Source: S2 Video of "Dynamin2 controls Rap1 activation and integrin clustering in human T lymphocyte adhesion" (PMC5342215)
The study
The authors ask whether the large GTPase dynamin2, best known for its role in endocytosis, has a part in integrin-dependent adhesion and migration of human T cells, using chemical inhibitors and RNAi.

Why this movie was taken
It tests adhesion in a flow chamber that mimics shear in blood vessels. Primary human resting CD4+ T cells are drawn over a surface coated with the integrin ligands ICAM-1-Fc and VCAM-1-Fc and covered with the chemokine CXCL12, at 2.8 dyn/cm2. Left panel: DMSO (solvent control). Right panel: dynasore, an inhibitor of dynamin2 activity. Phase contrast, 20x objective, no fluorescent marker, 37°C. Arrows in the banner show flow from left to right. Images every 10 s for 30 min in total; clock printed at lower left. Scale bar 50 µm. The last frame lacks the flow banner and clock; it may show the surface after the HBSS wash used in this assay, but the caption does not say so.

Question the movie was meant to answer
How do T cells behave on the coated surface under flow over time, and does this differ between DMSO and dynasore?

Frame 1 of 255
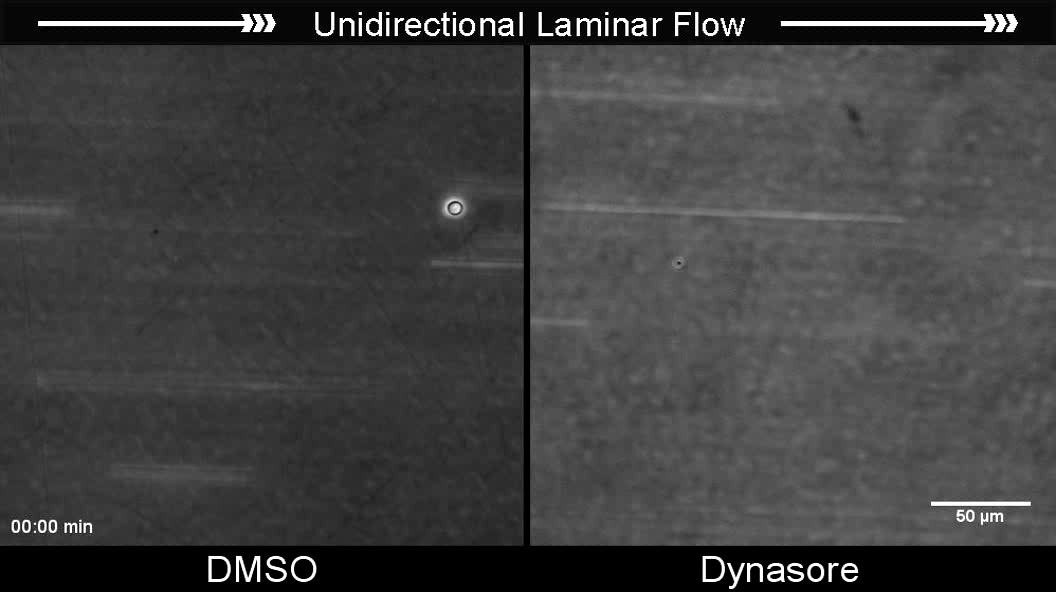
Resting CD4+ T cells are being carried over a mimic of inflamed vessel wall, and capture has barely begun. In vessels, a passing T cell must convert a brief contact into firm arrest. From other work, immobilised CXCL12 signals through CXCR4 and, within a second or less, drives talin- and kindlin-dependent activation of the integrins LFA-1, which binds ICAM-1, and VLA-4, which binds VCAM-1. No selectin ligand is listed in the coating, so first tethering probably relies on VLA-4 and VCAM-1. Arrested cells normally then spread, polarise and crawl, which requires turnover of integrin bonds and actin remodelling. Dynasore tests whether dynamin2's GTPase activity supports any of these steps, though it can also have off-target effects.

At time zero most visible cells are still in transit: they travel far enough during one exposure to smear into streaks along the flow in both panels. One DMSO-treated cell appears sharp, so it is held or nearly held by the surface; its round, phase-bright body shows that it has not yet spread. No dynasore-treated cell is clearly arrested, the small speck there probably being debris. With a single captured cell, this says nothing yet about a drug effect.

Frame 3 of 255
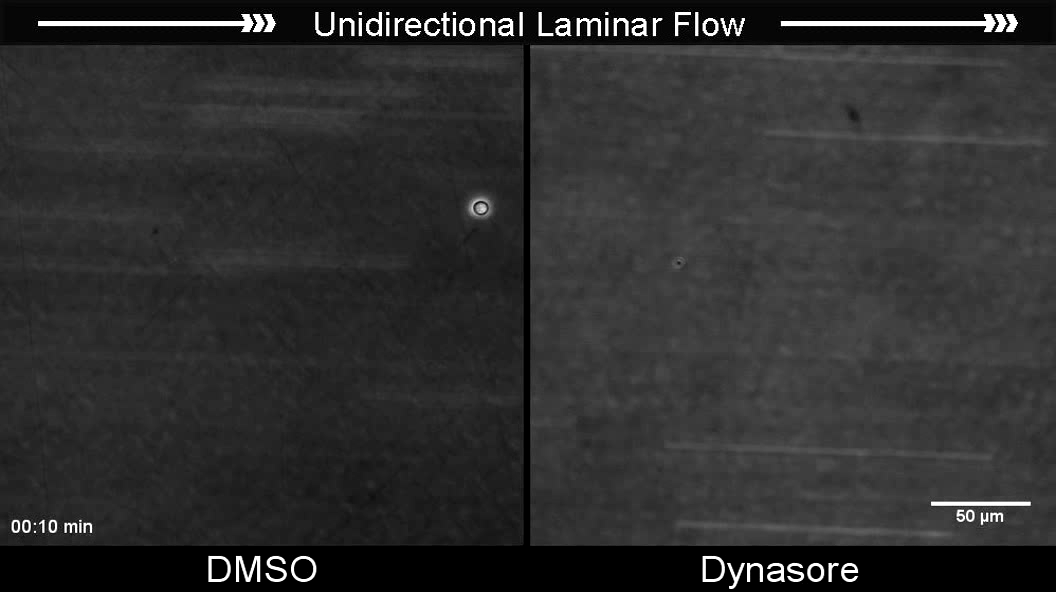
The DMSO-treated cell is held by bonds too weak or too short-lived for firm arrest, so the flow is still displacing it. It lies about 13 µm, between one and two cell diameters, directly downstream of its earlier position, while a fixed mark on the surface has not moved. That averages about 1.3 µm/s, far slower than the streaking free cells but too fast for T cell crawling, and its round, phase-bright body shows no front or tail. It is probably rolling or slipping as VLA-4–VCAM-1 bonds break upstream and reform downstream, before enough integrins are activated to stop it. With 10 s between images, a brief release and recapture, or replacement by another cell, is also possible. The earlier "captured" is therefore better read as tethered.

Dynasore-treated cells still pass as streaks with none arrested; the unmoved, unchanged speck fits debris. One tethered control cell is still no evidence of a drug effect.

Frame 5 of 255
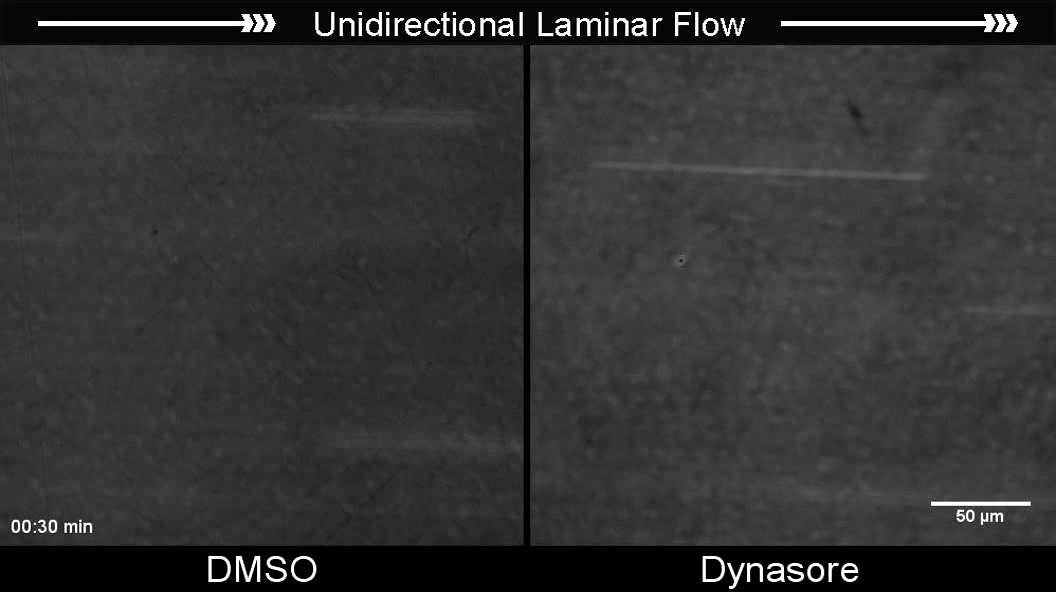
The tethered DMSO-treated cell never converted its contact into firm arrest and has left the field. It advanced about 20 µm along the flow between 10 and 20 s, and was still round at the downstream edge. By 30 s it is gone. At about 2 µm/s it was not slowing, which supports rolling or slipping on short-lived bonds; whether it then detached or simply rolled on out of view cannot be told. Its CXCL12-triggered integrin activation had probably not yet produced enough strong, clustered bonds to resist shear.

A second DMSO-treated cell appeared, slightly blurred, near the upstream edge at 20 s and was absent 10 s later, probably another brief or slow contact that failed.

Dynasore-treated cells pass only as streaks. Some streaks are quite sharp, suggesting that cells travel near the focal plane without being caught. Neither condition now holds an arrested cell, so a drug effect remains undecided.

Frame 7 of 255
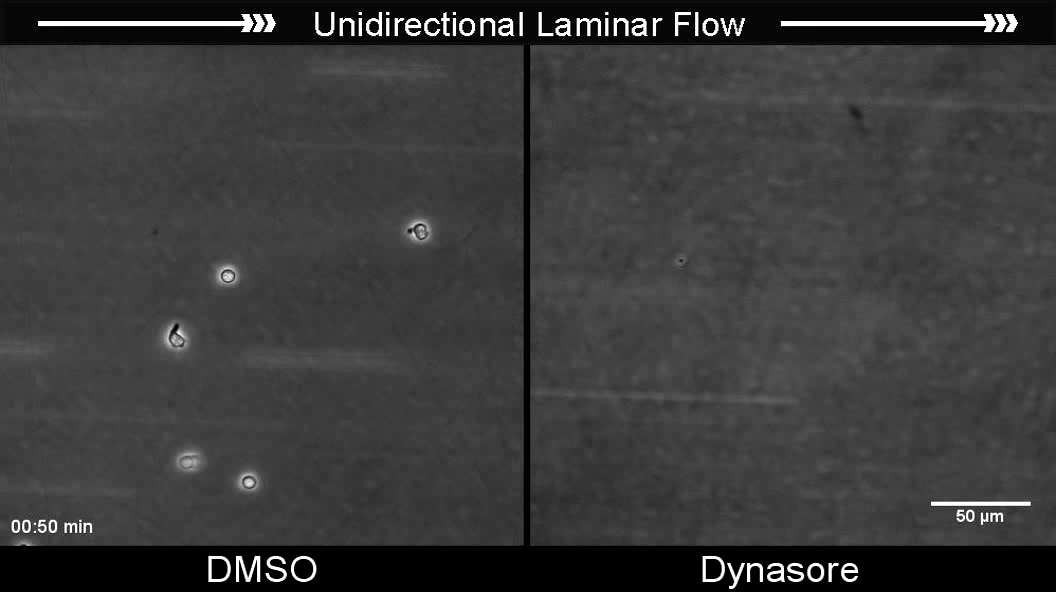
DMSO-treated T cells are now being captured in numbers, though most contacts are still weak. Two round cells tethered by 40 s; by 50 s five lie on the surface, plus one cut off at the upstream corner. The two appear to advance along the flow by about 23 and 37 µm in 10 s, and the faster one is smeared, so they are probably still rolling or slipping on short-lived VLA-4 or LFA-1 bonds. The corner cell has barely shifted and is the best candidate so far for firm arrest.

Two new arrivals are irregular, with phase-dark projections. These could be thin membrane pushed out as CXCL12 triggers actin assembly, but attached debris or cells that arrived misshapen are also possible.

One round dynasore-treated cell slowed at the downstream edge at 40 s and was gone by 50 s, so dynasore does not abolish initial contact. A control advantage is emerging, but unequal cell delivery could contribute.

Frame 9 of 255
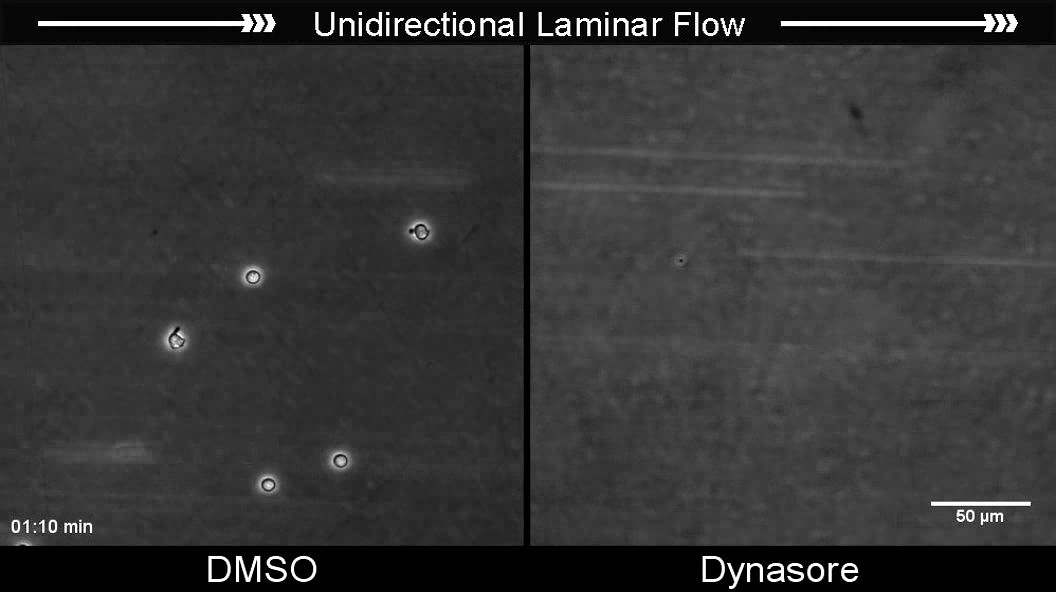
DMSO-treated T cells are now turning tethers into firm arrest. The two irregular cells have held position for 20 s, as has the cell at the upstream corner. One round cell advanced about 9 µm along the flow in the first 10 s, then stopped. The cell that was smeared, if it is the same one, slowed from roughly 6 to 1 µm/s, while another still slips at a steady 0.6 µm/s. Such braking fits CXCL12–CXCR4 signalling switching more LFA-1 and VLA-4 to high affinity, so that enough bonds share the load.

The braking cells remain round and phase-bright, so arrest comes before visible spreading. One irregular cell's dark projection appears shorter, which could be membrane retraction or a change in tilt. Another cell, caught as a streak ending in a faint cell outline, probably slowed sharply during the exposure.

Dynasore-treated cells still only pass as streaks. The control advantage has strengthened, and plenty of treated cells are arriving, but their distance from the surface is unknown.

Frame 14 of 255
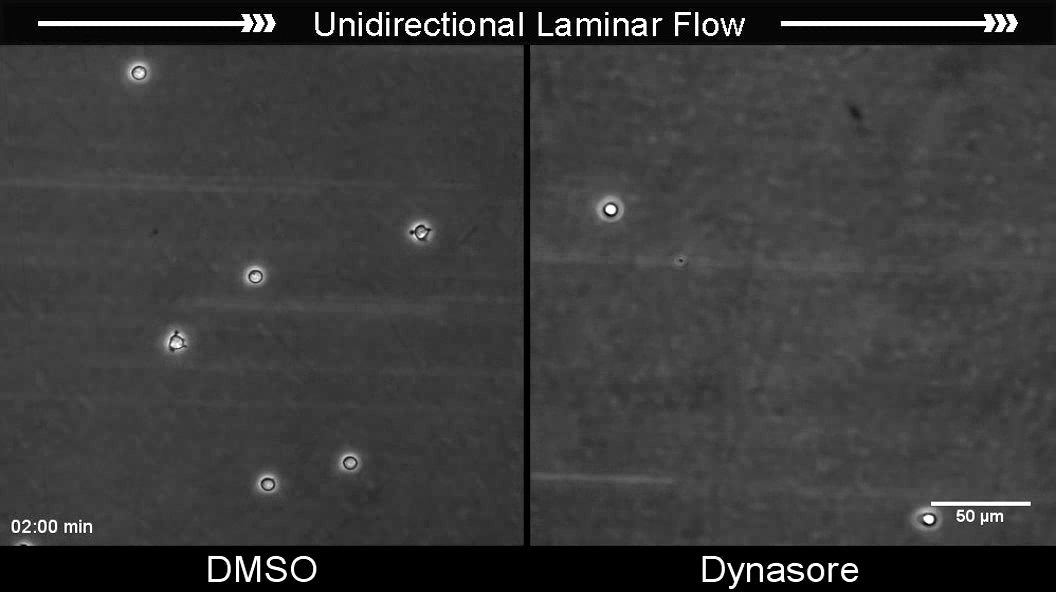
DMSO-treated T cells are consolidating their arrest, while dynasore-treated cells are only starting to make contacts that last. The last slipping control cell drifted about 5 µm downstream, mostly by 90 s, then stopped. The other control cells have stayed put for 50 s, apart from about 1-2 µm of shift in one, so their bonds now carry the shear load.

The two irregular cells now have several small projections around their edges. This makes actin-driven membrane extension more likely than attached debris, although blebbing or rotation could look similar, and neither cell has spread or crawled. A newly tethered control cell still travels at nearly 6 µm/s, and an elongated one was held at 110 s but gone 10 s later.

One dynasore-treated cell, seen at 100 s, was absent by 110 s. Another has lasted at least 10 s, slipping about 3 µm, and a third has just appeared. Treated cells can therefore tether and brake; whether they will stay is unknown.

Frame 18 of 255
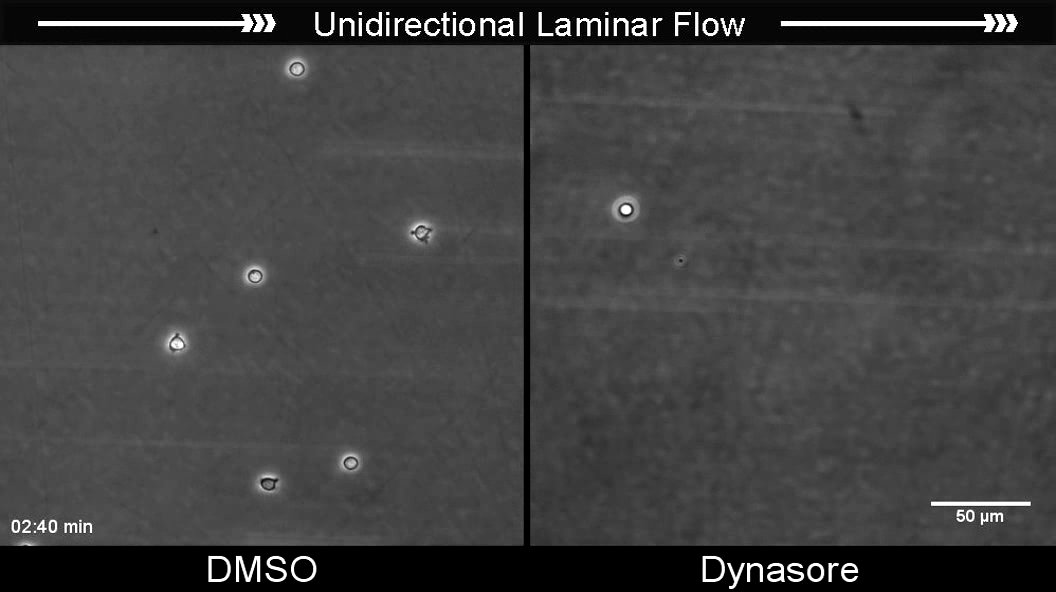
One arrested DMSO-treated T cell has begun to change shape, while the dynasore-treated cells still fail to arrest. From 140 s, this control cell turns from a phase-bright sphere into a darker, irregular body with small projections, without losing its place. This is probably early spreading, as chemokine and integrin signals drive actin assembly and flatten the cell. A streak ends beside it at 140 s, so a bump from a passing cell could also contribute. The two irregular cells remodel their projections in place, and the other arrested cells hold.

The recently tethered control cell travels about 80 µm in 40 s in uneven steps, dropping from 4 to 0.6 µm/s and then speeding up to 1-2 µm/s. Some bond clusters therefore brake it without stopping it.

One dynasore-treated cell left within 10 s, and another appeared in only one image. The remaining one stays round and slips steadily at 0.2 µm/s: its bonds slow it greatly, but do not yet lock.

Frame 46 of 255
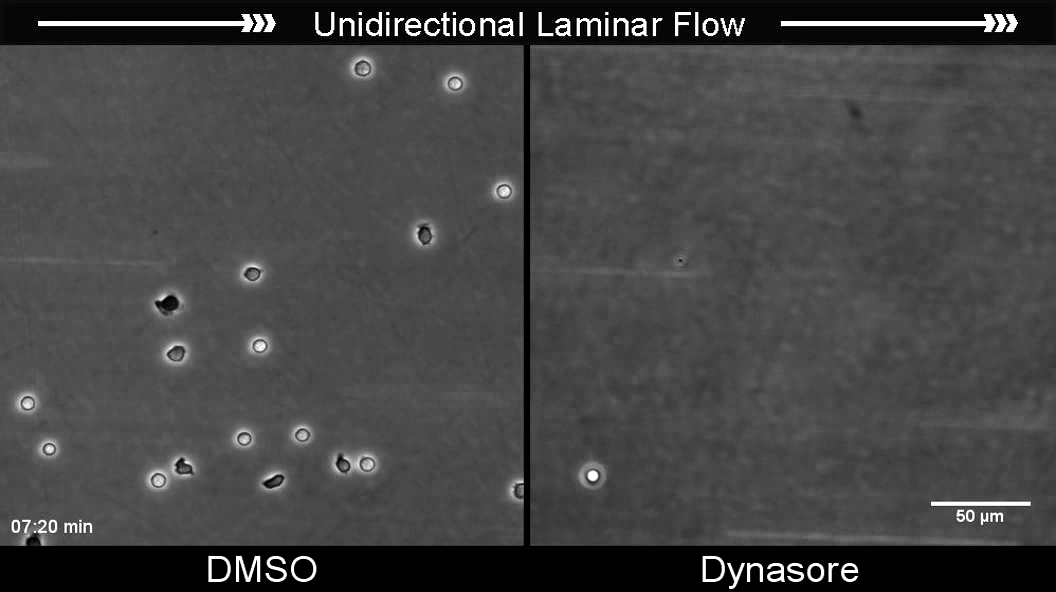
DMSO-treated T cells are now accumulating through firm arrest and spreading, while dynasore-treated cells tether, brake and are lost. Six whole control cells have become 17. About half have turned from phase-bright spheres into dark, irregular or elongated bodies, as expected when a cell flattens onto the ligands. One, round at 5:00, puts out a pointed projection by 5:50 and is dark by 7:20. Both early irregular cells darkened in place, supporting membrane extension over debris. One of them shifted about 5 µm across the flow, perhaps the start of crawling, though uneven spreading could do this. Capture remains imperfect: several control cells came and went.

The slow dynasore-treated cell slipped about 11 µm by 5:00, then sped up and was gone by 5:20. Two others braked to about 0.2-0.4 µm/s for nearly a minute before leaving, and others slipped straight through at several µm/s. Only one newcomer remains, and none spread. Bonds therefore form and can brake a treated cell, but do not consolidate. Dynamin2 activity probably supports integrin activation, clustering or cytoskeletal anchorage, though off-target effects of dynasore remain possible.

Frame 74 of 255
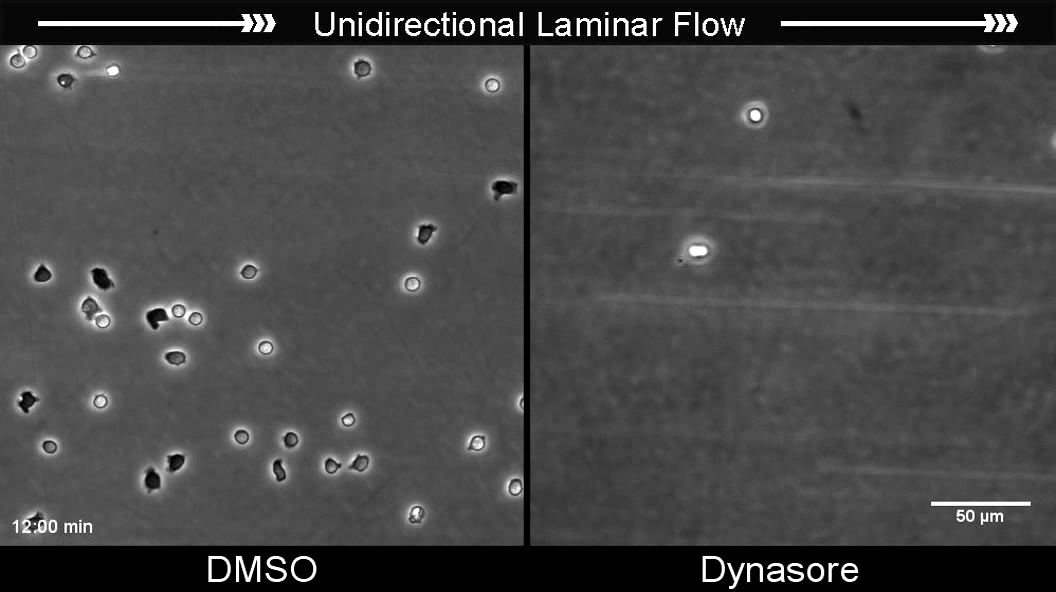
The DMSO-treated T cells have moved from arrest to spreading and, in some, crawling, as their whole-cell number doubles to about 34. Two cells captured by 8:10 are dark and irregular by 9:40, so spreading can follow arrest within about 90 s. The cell that was round at 5:00 and dark by 7:20 has since shifted gradually about 9 µm, obliquely upstream, whereas the early irregular cell beside it has hardly moved. Shear alone cannot push a cell that way, so this supports crawling, probably by actin-driven protrusion with integrin bonds turning over. Another control cell stays round and drifts about 19 µm downstream in uneven steps, so arrest remains partial in some. Several newcomers sit beside arrested cells; these may slow local flow or catch passing cells.

More dynasore-treated cells contact the surface, and one now brakes fully: it slips in at 11:00 and from 11:10 stays within about 1 µm of one place for 50 s, still round and phase-bright. The others roll or slip away. Some appear as joined beads, probably stop-and-go motion during the exposure, though cell doublets are possible. Repeated contact with little retention makes poor delivery a weaker explanation and favours poor bond strengthening.

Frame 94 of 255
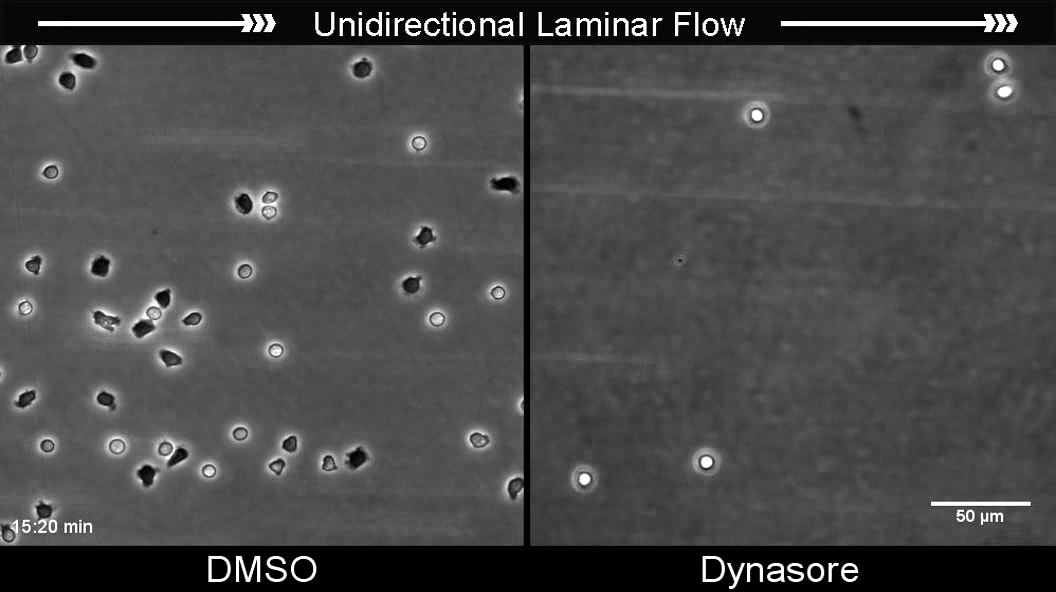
DMSO-treated T cells keep turning arrest into spreading, while one dynasore-treated cell shows that arrest is possible without it. That treated cell has held to within about 2 µm since 11:10, yet it is still round and phase-bright after 250 s, long enough for many control cells to have spread. Other treated cells still move on; one slips about 60 µm in 70 s. A round control cell leaves the field at a similar 1 µm/s, which suggests that tethering bonds work comparably and that dynasore mainly impairs their consolidation and spreading.

Whole control cells rise to about 42. One long-held cell extends projections by 13:40 and is dark by 14:50, while a cell captured by 13:40 darkens equally fast, probably through actin-driven flattening. One spread cell moves gradually about 9 µm, partly upstream, supporting active crawling. Control cells still vary: one remains round and creeps 5 µm downstream, so its bonds hold almost firmly but have not triggered spreading.

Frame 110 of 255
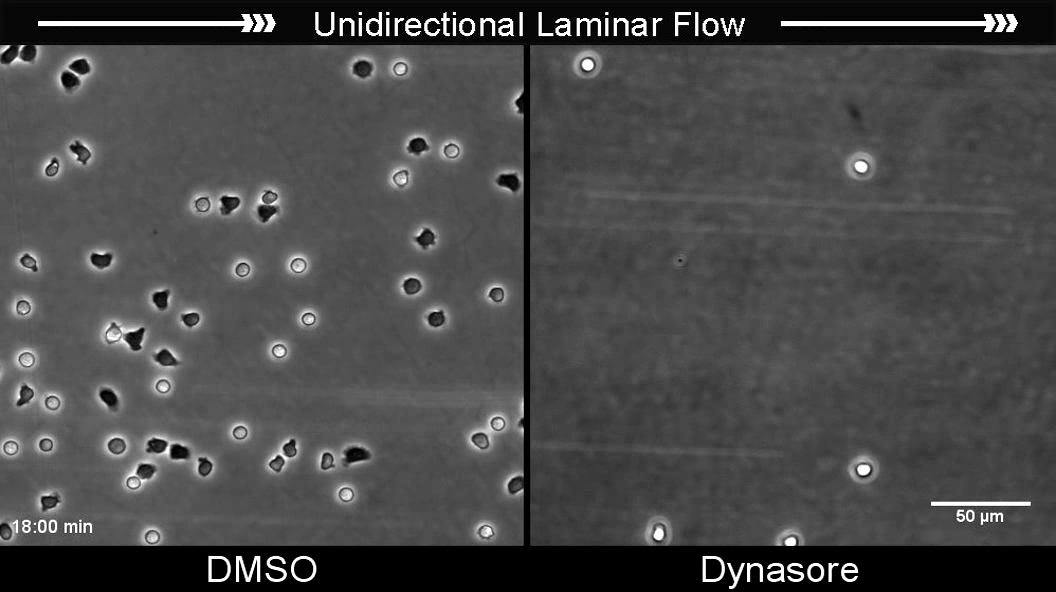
DMSO-treated T cells keep accumulating, spreading and crawling, whereas dynasore-treated cells brake but do not progress further. Whole control cells rise from about 42 to 55. Several that were round at 15:20 are dark by 18:00, one changing mainly between 17:10 and 17:30, so spreading can begin minutes after arrest. One dark cell advances gradually about 7 µm directly upstream, the clearest crawling so far, because this motion opposes shear and needs traction from integrins coupled to actin.

The arrested dynasore-treated cell lets go: it holds until 16:00, nearly five minutes in all, then rolls off along its own streamline at 4-5 µm/s and reaches the downstream edge by 16:30. Its adhesion collapsed within one 10 s interval, so even long arrest was reversible. Two treated cells slipped in parallel at 0.7-0.9 µm/s until 16:40; one then sped up to as much as 4 µm/s and left, while the other slowed to 0.1 µm/s. A third also nearly stopped. All stayed phase-bright, so bonds can brake them, but probably lack the reinforcement needed for stable arrest and spreading.

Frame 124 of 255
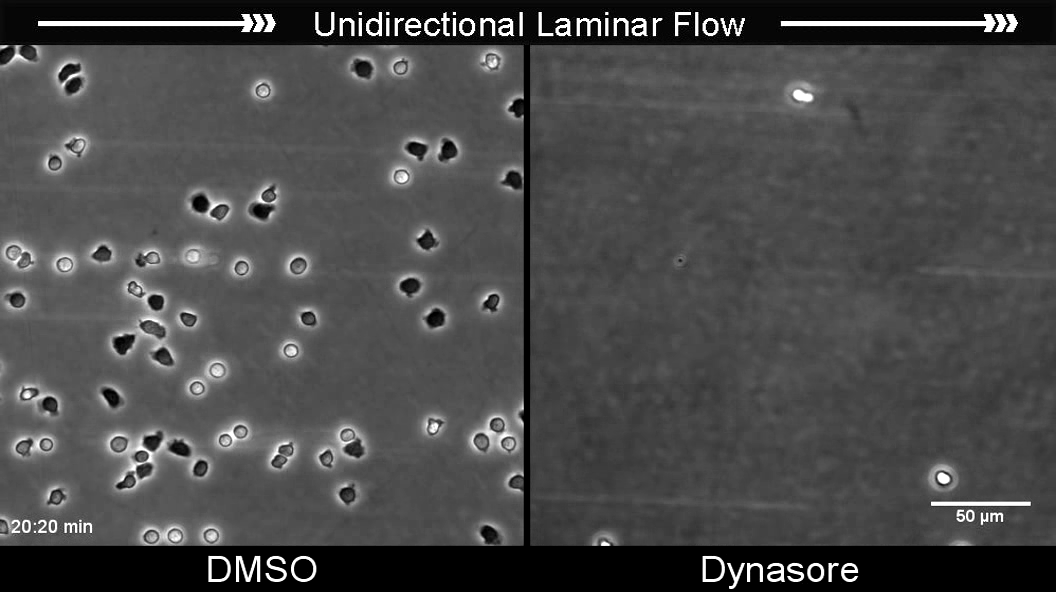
DMSO-treated T cells keep anchoring and reshaping, while dynasore-treated cells brake, then lose hold. Whole control cells rise from 55 to nearly 70. One long-held round cell darkens in place between 19:10 and 20:00, probably by actin-driven flattening, but two dark, irregular cells turn phase-bright again without detaching. Spreading is therefore reversible, perhaps as protrusions retract between rounds of crawling. One spread cell advances gradually about 5 µm upstream, while its paler neighbour passes around or over it and flattens downstream.

Firm arrest remains uneven: a round control cell slips about 95 µm in uneven steps. As it reaches a stationary round cell, that cell shifts about 17 µm downstream, then holds again, consistent with a collision that broke bonds which then reformed.

The dynasore-treated cell slowed to 0.1 µm/s keeps that pace until 19:50, then slips about 30 µm in the last 30 s, accelerating to over 1 µm/s. About eight treated cells were in contact near 19:10, yet few remain and none has spread, supporting weak bond reinforcement over poor delivery.

